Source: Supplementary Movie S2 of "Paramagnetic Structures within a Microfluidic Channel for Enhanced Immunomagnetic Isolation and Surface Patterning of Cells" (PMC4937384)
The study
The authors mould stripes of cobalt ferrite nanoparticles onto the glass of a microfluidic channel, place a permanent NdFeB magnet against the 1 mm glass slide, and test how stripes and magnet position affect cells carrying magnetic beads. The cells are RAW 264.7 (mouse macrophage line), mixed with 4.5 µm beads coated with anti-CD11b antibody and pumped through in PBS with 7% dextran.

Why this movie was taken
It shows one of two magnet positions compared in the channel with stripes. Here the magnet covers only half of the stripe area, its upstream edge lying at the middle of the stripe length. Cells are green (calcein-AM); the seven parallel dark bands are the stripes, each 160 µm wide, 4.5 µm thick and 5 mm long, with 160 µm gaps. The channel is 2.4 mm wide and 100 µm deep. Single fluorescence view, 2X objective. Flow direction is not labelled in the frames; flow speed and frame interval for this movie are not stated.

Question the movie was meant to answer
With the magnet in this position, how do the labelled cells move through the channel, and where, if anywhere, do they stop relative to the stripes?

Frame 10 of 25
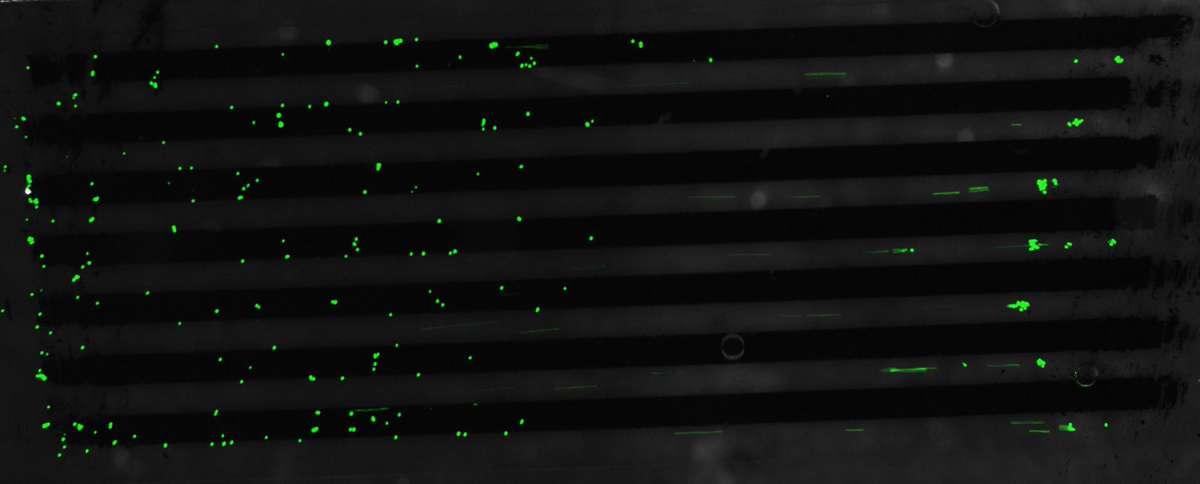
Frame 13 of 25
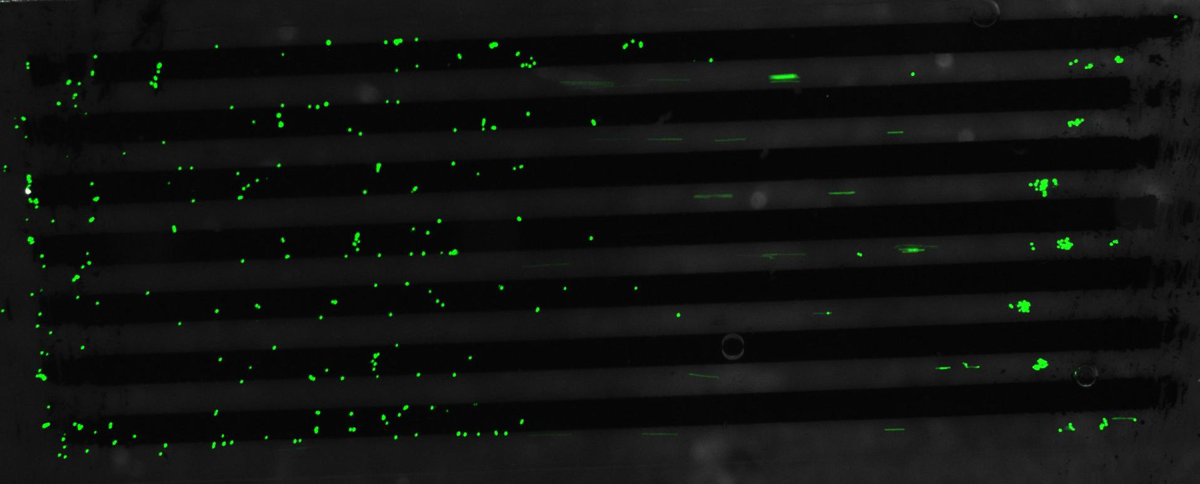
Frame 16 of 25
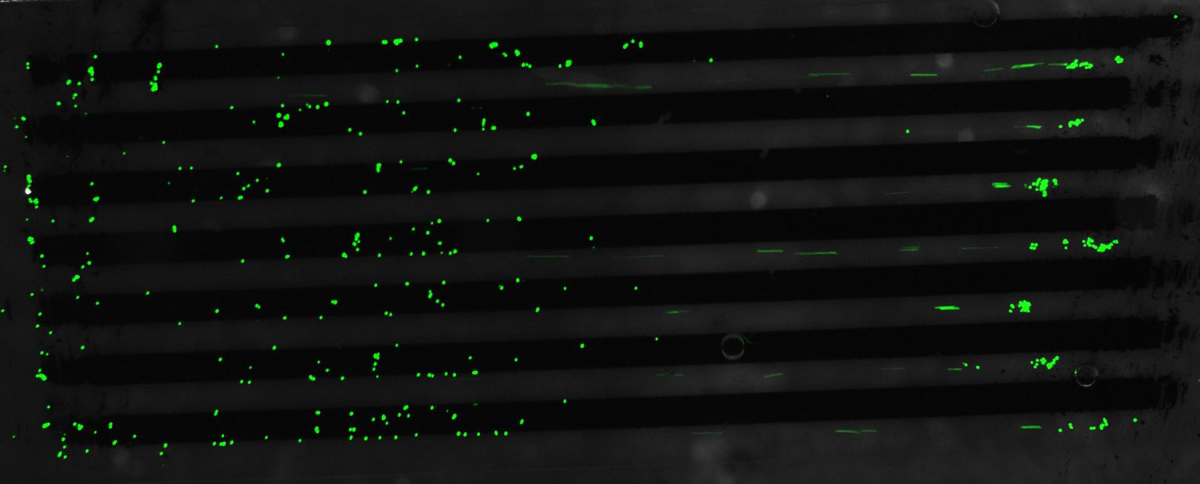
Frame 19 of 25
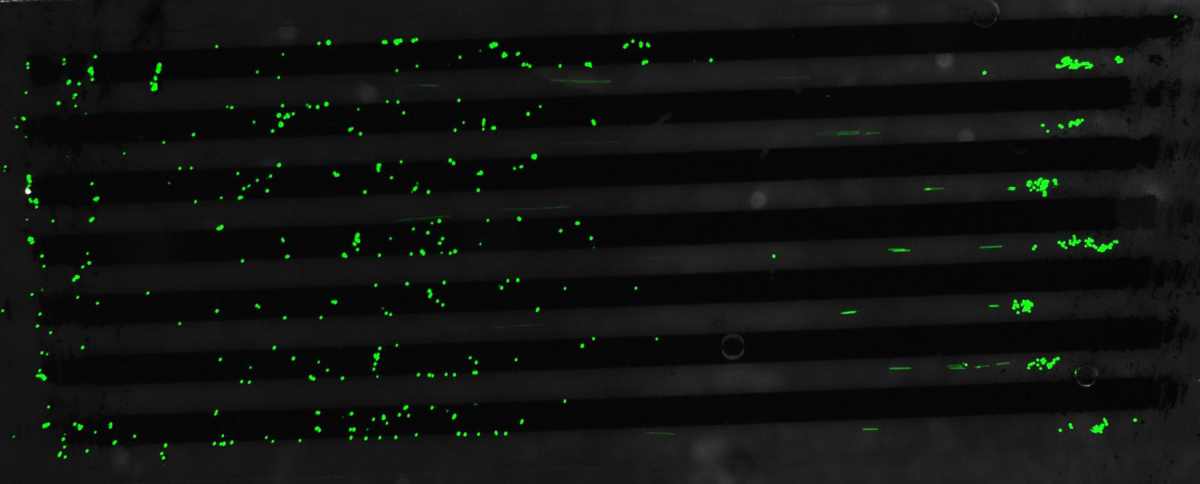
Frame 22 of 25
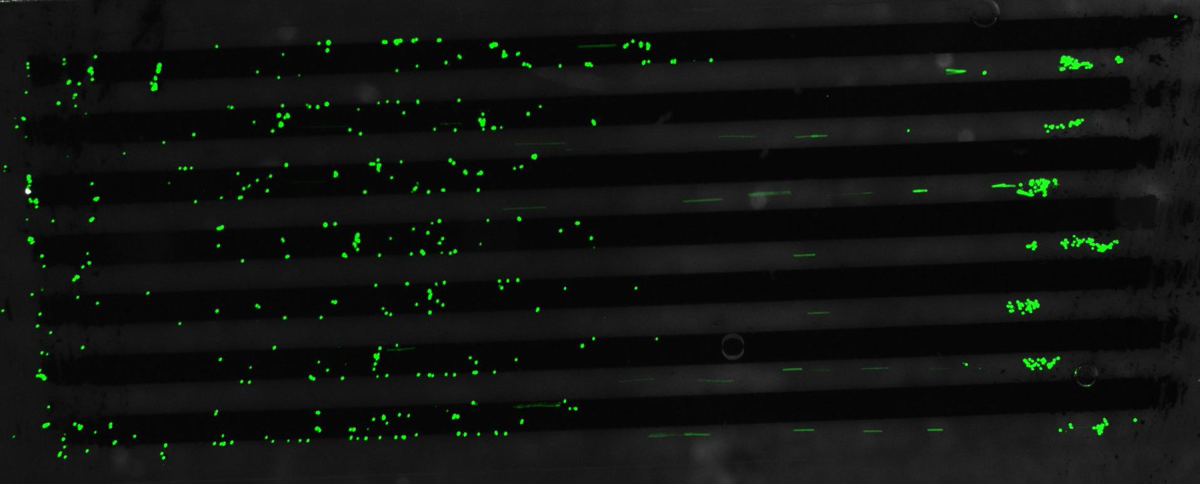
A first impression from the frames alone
Downstream clumps look loose, with separately resolved cells and a zigzag chain, suggesting side-by-side bead repulsion within a trap. Seen in the close-ups: the fifth-gap clump is compact around frames 10-13, but by about frames 17-25 many of its cells are separate dots with spaces between them. The fourth-gap group becomes a winding chain from frame 15. The notes assumed that held beads attract newcomers. Established: parallel dipoles standing side by side repel, and attract end to end. Over the magnet, a mostly vertical field would make beads on the glass repel laterally, so a clump would be a crowd pressed together by drag and the trap. Display saturation and bead-to-cell offsets could also change the apparent spacing.

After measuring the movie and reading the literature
Some trapped cell clumps slide and open
In three of seven lanes a trapped clump of bead-labelled cells slid downstream in steps and changed shape, and the cells stayed about as close as the image can resolve, so the movie shows no wide spacing of the kind repelling beads would give, while what makes the clumps move is unknown.

The first reader saw trapped cells at the downstream stripe ends change from compact to loose, with a zigzag chain in the fourth gap, and proposed that beads standing side by side repel. Two tests that claim needs, imaging the beads and changing the field or flow, cannot be run on this movie.

Part of the observation holds. In the fifth gap the core keeps the same brightness and area from frame 13 to 20 (about 11 cell-equivalents, 137-146 px). The separate dots at frame 17 are cells parked upstream, not a loosened core. From frame 18 to 21 the pack slides downstream and then opens into connected subclusters. Median nearest-neighbour spacing stays near 4 px, though saturation hides early pairs.

The fourth-gap chain is real and joined. A group moves between stopping places and at frames 14-15 meets cells parked at the stripe end, becoming one connected winding body of the same brightness (36.2k, 35.9k).

Over all seven gaps, clump patterns shifted by 2 px or more in three (gaps 4, 5 and 6), in 8 of 105 steps, every time downstream. Four gaps never shifted. I first thought arriving cells pushed the clumps. The count speaks against this: 3 of 11 moving steps had a net gain of a cell or more, against 38 of 94 still steps. Counting cells just upstream gives 9 of 11 against 52 of 94, which is undecided. The cause of slipping is therefore untested; drag on a marginally held clump is inference.

Is there an exclusion zone? Pairs in clumps resemble a simulated 21 um exclusion and not a 32 um one. But 21 um is also the resolution limit, and clipping may create some false short pairs. A cell with 4.5 um beads is nearly that wide (inference), and the paper's Fig. 2a shows two cells joined through beads. Wide repulsion is not seen. Contact-scale repulsion is not excluded: newcomers stop 4-10 px short of the core and dark gaps persist during the slide, and rough forces could rival drag at 13 um with four beads per cell.

Loose groups also appear in both other movies, so looseness is not special to this trap.

The paper shows the final clumps (Fig. 4d) and gradients (Fig. S1) but not spacing or clump history. The nearest paper opened, PMC8233783, already reports magnet-held deposits dragged by flow. What remains is a small detail in one movie, best settled by imaging beads at high magnification.

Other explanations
1) Side-by-side bead repulsion sets the spacing (about 15%). For: magnetisation is perpendicular to the glass (Methods); parallel side-by-side dipoles repel; dark gaps kept during the slide; newcomers halt short of the core. Against: gap-5 core stays packed at least 35 s; gap-4 chain is one connected component and gap 1 is one solid component at f24-25; nearest-neighbour distance flat; no 32 um exclusion. Rough forces with assumed bead magnetisation and viscosity: at 21 um 0.8-3 pN (1 bead per cell) or 13-51 pN (4 beads); drag 160-410 pN. At 13 um with 4 beads it is 86-344 pN, so contact-scale repulsion could rival drag and is below resolution.
2) Saturation/blur (10% alone; contributes). About 40-60% of gap-5 clump pixels saturate and cells under 4 px merge. Cannot explain the slide or shape change.
3) Newcomers push or jostle the clump (10% as main driver). For: 9 of 11 moves had cells arriving or just upstream; gap 5 gained 37.2k to 50.3k over f18-22. Against: 3 of 11 versus 38 of 94 for net gain; in gap 5 the slide began at f18>19 with a gain of only 0.4 cell.
4) Fixed glass sites (4% alone): gap-4 cells stop repeatedly at x about 1033, 1066, 1113.
5) Flow pulse or drift (1%): no drift; gaps move at different frames.

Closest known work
Nearest: PMC8233783 (opened in passages): bead deposits beside a magnet grow and at low flow some later thin as particles are dragged by the flow. Same: magnet-held deposits yield to drag. Differs: beads only, whole deposits. Left as new: only cell-scale steps, in 3 of 7 lanes of one movie.
PMC8490384 (opened): 360 nm paramagnetic particles in traps repel because moments are perpendicular to the plane. Same as the proposed physics; no cells or flow, and spacing resolved.
PMC9921439 (opened): perpendicular field pulses loosen superparamagnetic monolayers; no trap, flow or cells.
PMC4348664 (opened): labelled cells on micromagnets; aggregation at the magnet edge and a force/drag model for a cell cluster; no time course of clump shape.
PMC4633592, PMC12838995: not opened, search results only.

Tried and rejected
Claim that arriving cells push the clumps open: withdrawn after the arrival test (3 of 11 moving steps versus 38 of 94 still steps with net gain; Spearman signal-moved versus gain -0.29, versus upstream cells -0.09, N=105). Net gain is reduced when moving cells leave the window, so the negative sign is partly built in. Peak numbers in compact clumps rejected as a loosening measure (merging and clipping). Plain jitter nulls dilute dense clumps; 4 and 6 px hard-core nulls used instead, and the planted 6 px exclusion is detected. Movie S3 has too few stationary pairs. Drift rejected. Scripts that failed or gave no output: checks. One literature query returned nothing relevant; 7 queries in all.

